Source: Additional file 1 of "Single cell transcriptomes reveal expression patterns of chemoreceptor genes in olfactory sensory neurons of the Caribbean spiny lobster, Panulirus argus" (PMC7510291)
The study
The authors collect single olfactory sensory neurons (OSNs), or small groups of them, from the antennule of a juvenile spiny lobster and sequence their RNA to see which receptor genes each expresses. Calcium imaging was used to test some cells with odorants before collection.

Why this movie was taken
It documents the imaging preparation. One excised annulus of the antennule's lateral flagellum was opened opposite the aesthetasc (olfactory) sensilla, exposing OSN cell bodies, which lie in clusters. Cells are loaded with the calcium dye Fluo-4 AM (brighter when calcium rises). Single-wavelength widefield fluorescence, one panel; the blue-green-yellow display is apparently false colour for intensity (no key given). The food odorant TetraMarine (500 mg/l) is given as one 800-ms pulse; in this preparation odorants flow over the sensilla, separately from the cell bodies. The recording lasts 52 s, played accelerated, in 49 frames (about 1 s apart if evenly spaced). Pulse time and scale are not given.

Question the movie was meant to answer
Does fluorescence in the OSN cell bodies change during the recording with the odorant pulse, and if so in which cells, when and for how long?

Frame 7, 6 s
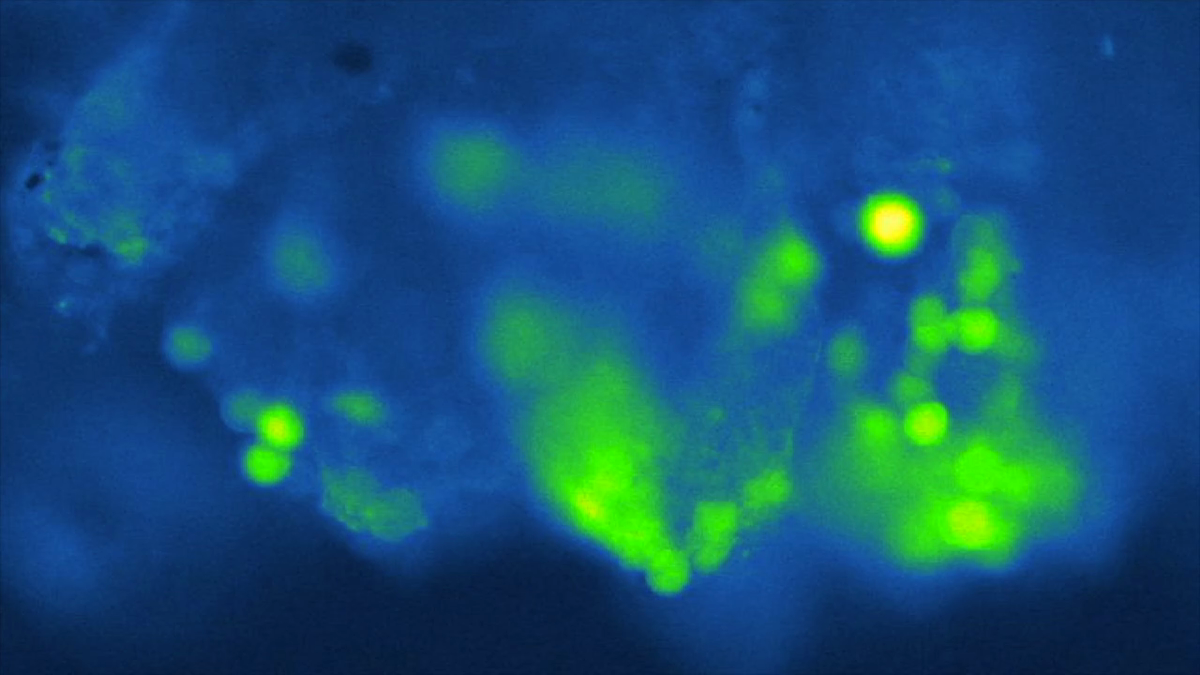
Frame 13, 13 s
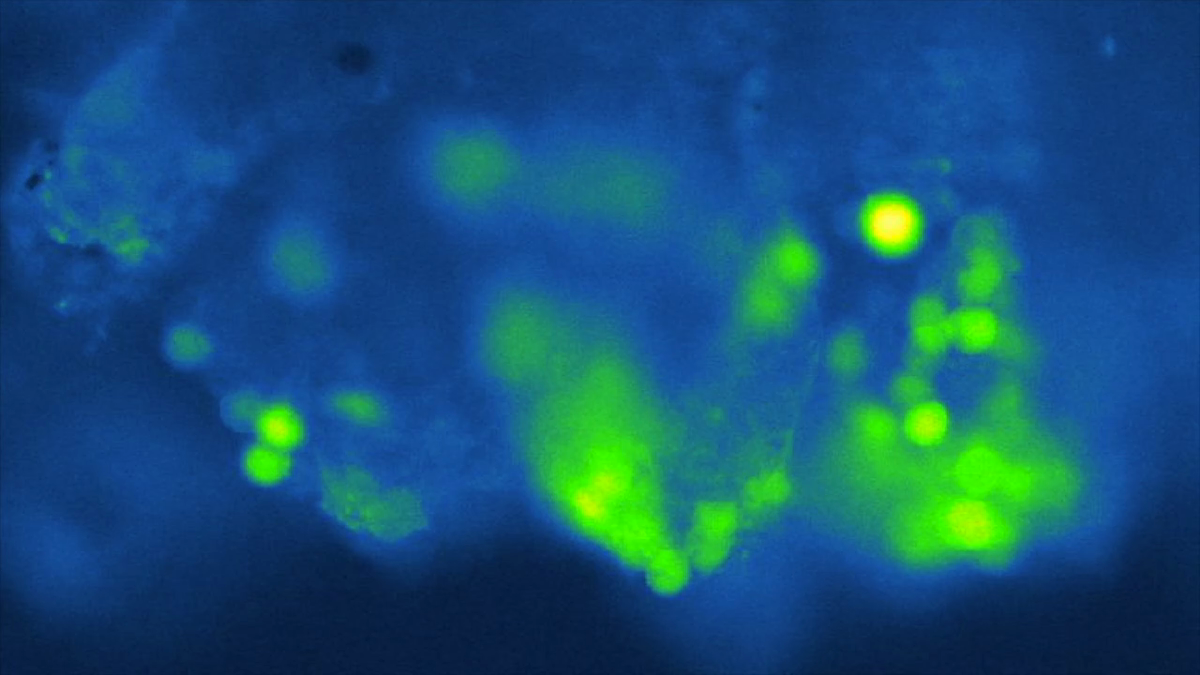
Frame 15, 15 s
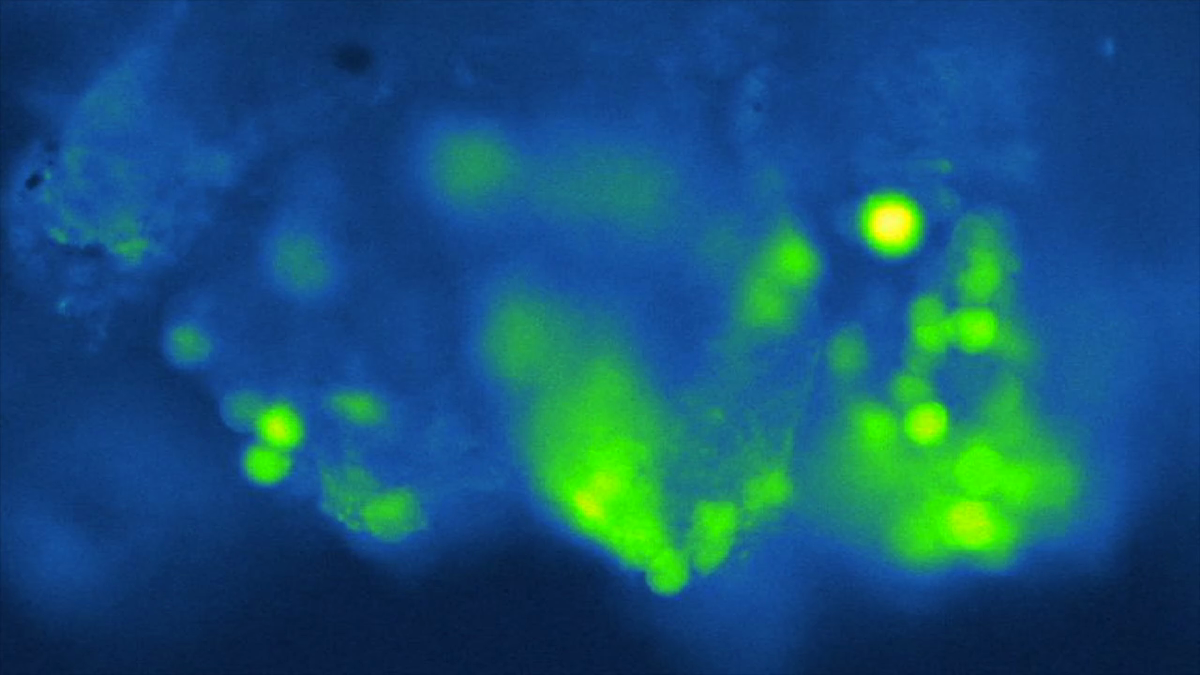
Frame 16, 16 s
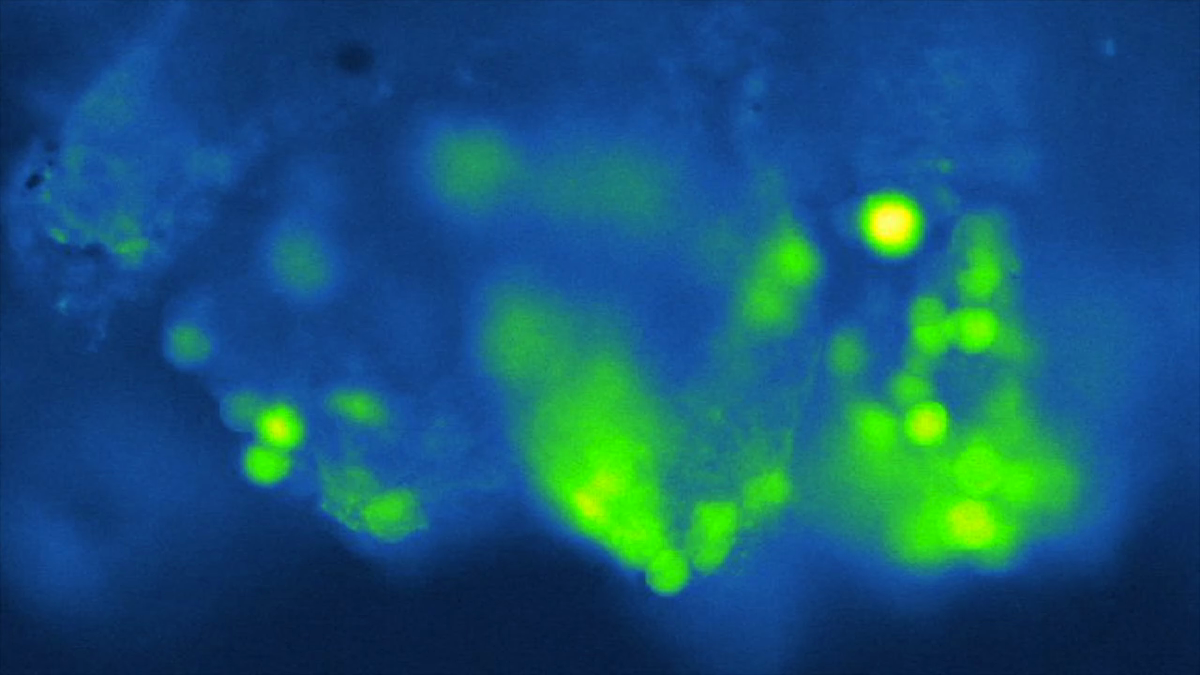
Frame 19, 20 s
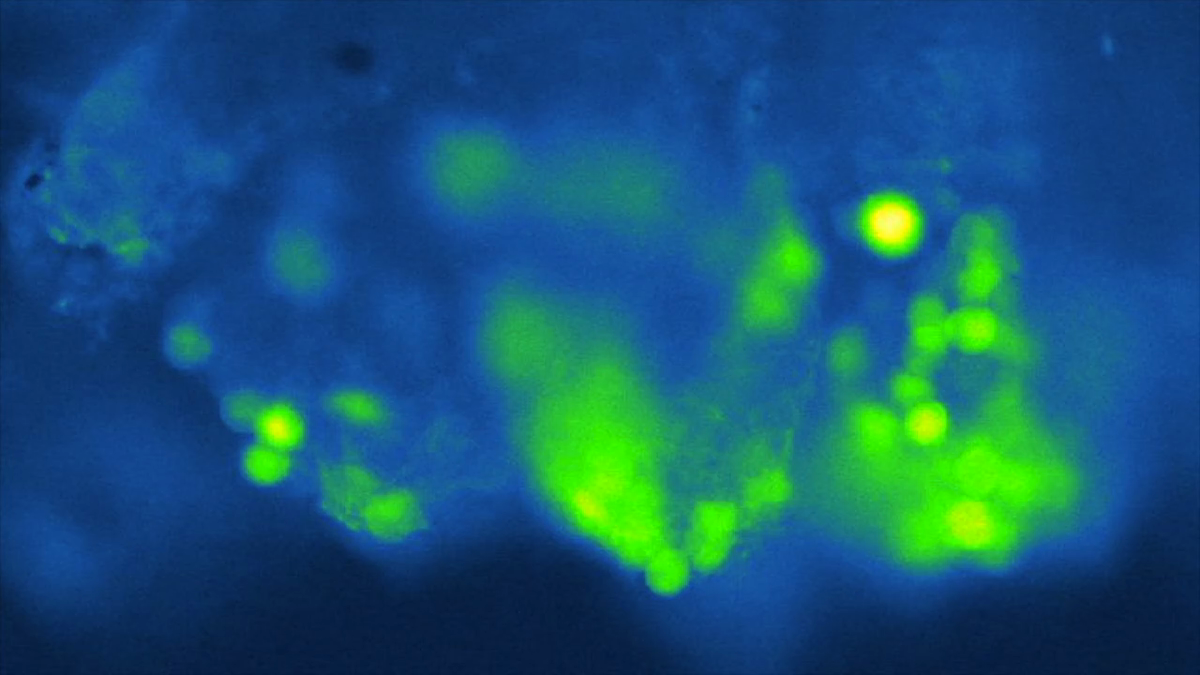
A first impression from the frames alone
One OSN makes repeated lone calcium events, with a possible 10-12 s rhythm that pauses during the shared response. Seen: this cell rises alone at about 2, 42 and 52 s, and also jumps at 14 s. The gaps are about 12 s (2 to 14 s) and 10 s (42 to 52 s), with no separate event visible in between. Known: lobsters have bursting OSNs whose odorant response depends on burst phase (PMC7224200). Inference: the cell may be a burster whose rhythm was taken over or masked by a long response and then restarted as calcium fell. If so, the 28 s gap is a physiological pause. Four events cannot establish a rhythm.

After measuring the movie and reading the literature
A food-responsive smell neuron also fires alone
In one lobster antennule movie, one smell cell brightened by itself three times and also responded to food odour, as known spontaneously bursting smell cells do, but the movie is too short to show a rhythm or a real pause.

Two things this movie cannot decide come first. The proposed 10-12 s rhythm rests on a single odour-free interval, and the proposed pause is compatible with chance (P = 0.14 by random placement, 0.07 by Poisson). There are no spikes, no odour-free recording and no second movie.

Some lobster olfactory neurons burst spontaneously and answer odours according to how long ago they last burst. The first reader suggested that one soma at the tissue edge is such a cell.

What is seen is solid. The soma near (392, 506) brightens alone at frames 3, 40 and 49, by 21, 11 and 17 display units in one frame. Of 77 unsaturated bright or changing spots, it is the only one with lone jumps above 8 units; the other 76 reach at most 6.4. Spots are not a count of cells, and five saturated ones could not be tested. The events share one footprint and the tissue shows no jolt. The first decays with a time constant of 2.6 s. The jump at frame 14 is different: it runs into the shared plateau and is best read as the start of the odour response, the earliest of 48 responding spots.

The rhythm fails because the first gap ends at the odour response and the 28 s gap spans it. That leaves 9.75 s. Random placement makes the two short gaps agree this well one time in five. As for the pause, full-size events on the plateau would have been seen, but an 11-unit event halved by dye saturation would be found only 29% of the time. A +5.3 bump at frame 34 may be a small event inside the supposed pause; only 2 of the 76 other spots reach 5 units. Calcium was about 70% recovered by frame 48, so the late events ride on a falling response.

The best reading is one spontaneously active neuron, perhaps a burster (about 55%), that also responds to food extract. The cause of its events is untested. The class is well described: the nearest paper, PMC3325939, reports calcium oscillations at 0.015-0.9 Hz in the same preparation, with simultaneous spike recording. The source's Table 1 lists two TetraMarine-responsive bursting cells. The passages read do not mention this cell's lone events, and Fig. 2 plots no trace; Figs 3 and 4 show only gene expression.

What is left as new is a possibility in one cell: that a short pulse silences a burster for nearly half a minute. Minutes of faster recording with repeated pulses and spikes from the same cell would decide.

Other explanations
1. Irregular spontaneous spike clusters in a low-rate tonic or phaso-tonic OSN. For: three events cannot show rhythm; tonic cells can fire as slowly as 0.01 Hz. Against: sharp, discrete one-frame rises. About 35%.
2. For the gap only: chance (P = 0.14 or 0.07) or masking of smaller events (frame-34 bump +5.3; 29% detection of a halved 11-unit event). Together about 85%; a true odour-driven pause about 15% at most, untested.
3. Frame-14 jump is a spontaneous event just before the odour response. For: earliest of 48 responding spots by 0.6 frame. Against: it runs directly into the plateau; a more sensitive or phaso-tonic cell would also lead. About 15%.
4. Movement, focus, illumination or compression artefact. Against: single-soma footprint, no shift step in neighbours, nothing comparable in 76 other spots. Under 2%.
5. Two overlapping cells. Against: all four tested sub-areas jump together. About 5%.
6. A second pulse or leak. Against: no other measured spot jumps at frames 3, 40 or 49 (maximum 4.0). Under 3%.

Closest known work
Nearest: PMC3325939 (opened, keyword passages). Same species, Fluo-4/Fura-2 preparation and TetraMarine; spontaneous calcium oscillations in single ORNs at 0.015-0.9 Hz (n=84), with spikes recorded from the same cell in an example. Same: lone calcium events in one ORN among quiet ones. Differs: theirs are regular and spike-verified; here three events and an odour response.
PMC4711578 (opened, keyword passages): lobster bursting ORNs, odour-evoked bursting depends on time since last burst, tens of seconds in the ensemble. Differs: no long calcium plateau with a pause in the passages read.
PMC7224200 (opened): the reader's citation; a plume model restating phase dependence and resetting; no cell data like this.
PMC12991211 (opened, keyword passages): early juvenile P. argus; oscillating ORNs (Fig. 2A) and 800-ms TetraMarine responses (Fig. 2B) in different clusters. Later than this source.
PMC7510291 (source, opened): Table 1.
Left as new: only the unproved possibility of a post-odour pause in this one cell.

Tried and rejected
Rhythm: one odour-free interval, 20% chance match, not established. Pause: P = 0.14 (placement) or 0.07 (Poisson), not established. Motion, focus or compression artefact: rejected. Two overlapping cells: unlikely. Deconvolution for hidden events in the plateau: peaks at frames 31 and 34 near noise, inconclusive. The first automatic search used each pixel's whole-movie variability as noise and missed the visible frame-3, 40 and 49 events, so it was replaced by raw-jump searches that find them (a check versus). A diffuse late rise below the soma (frames 32-37, 44-46) is left unexplained.

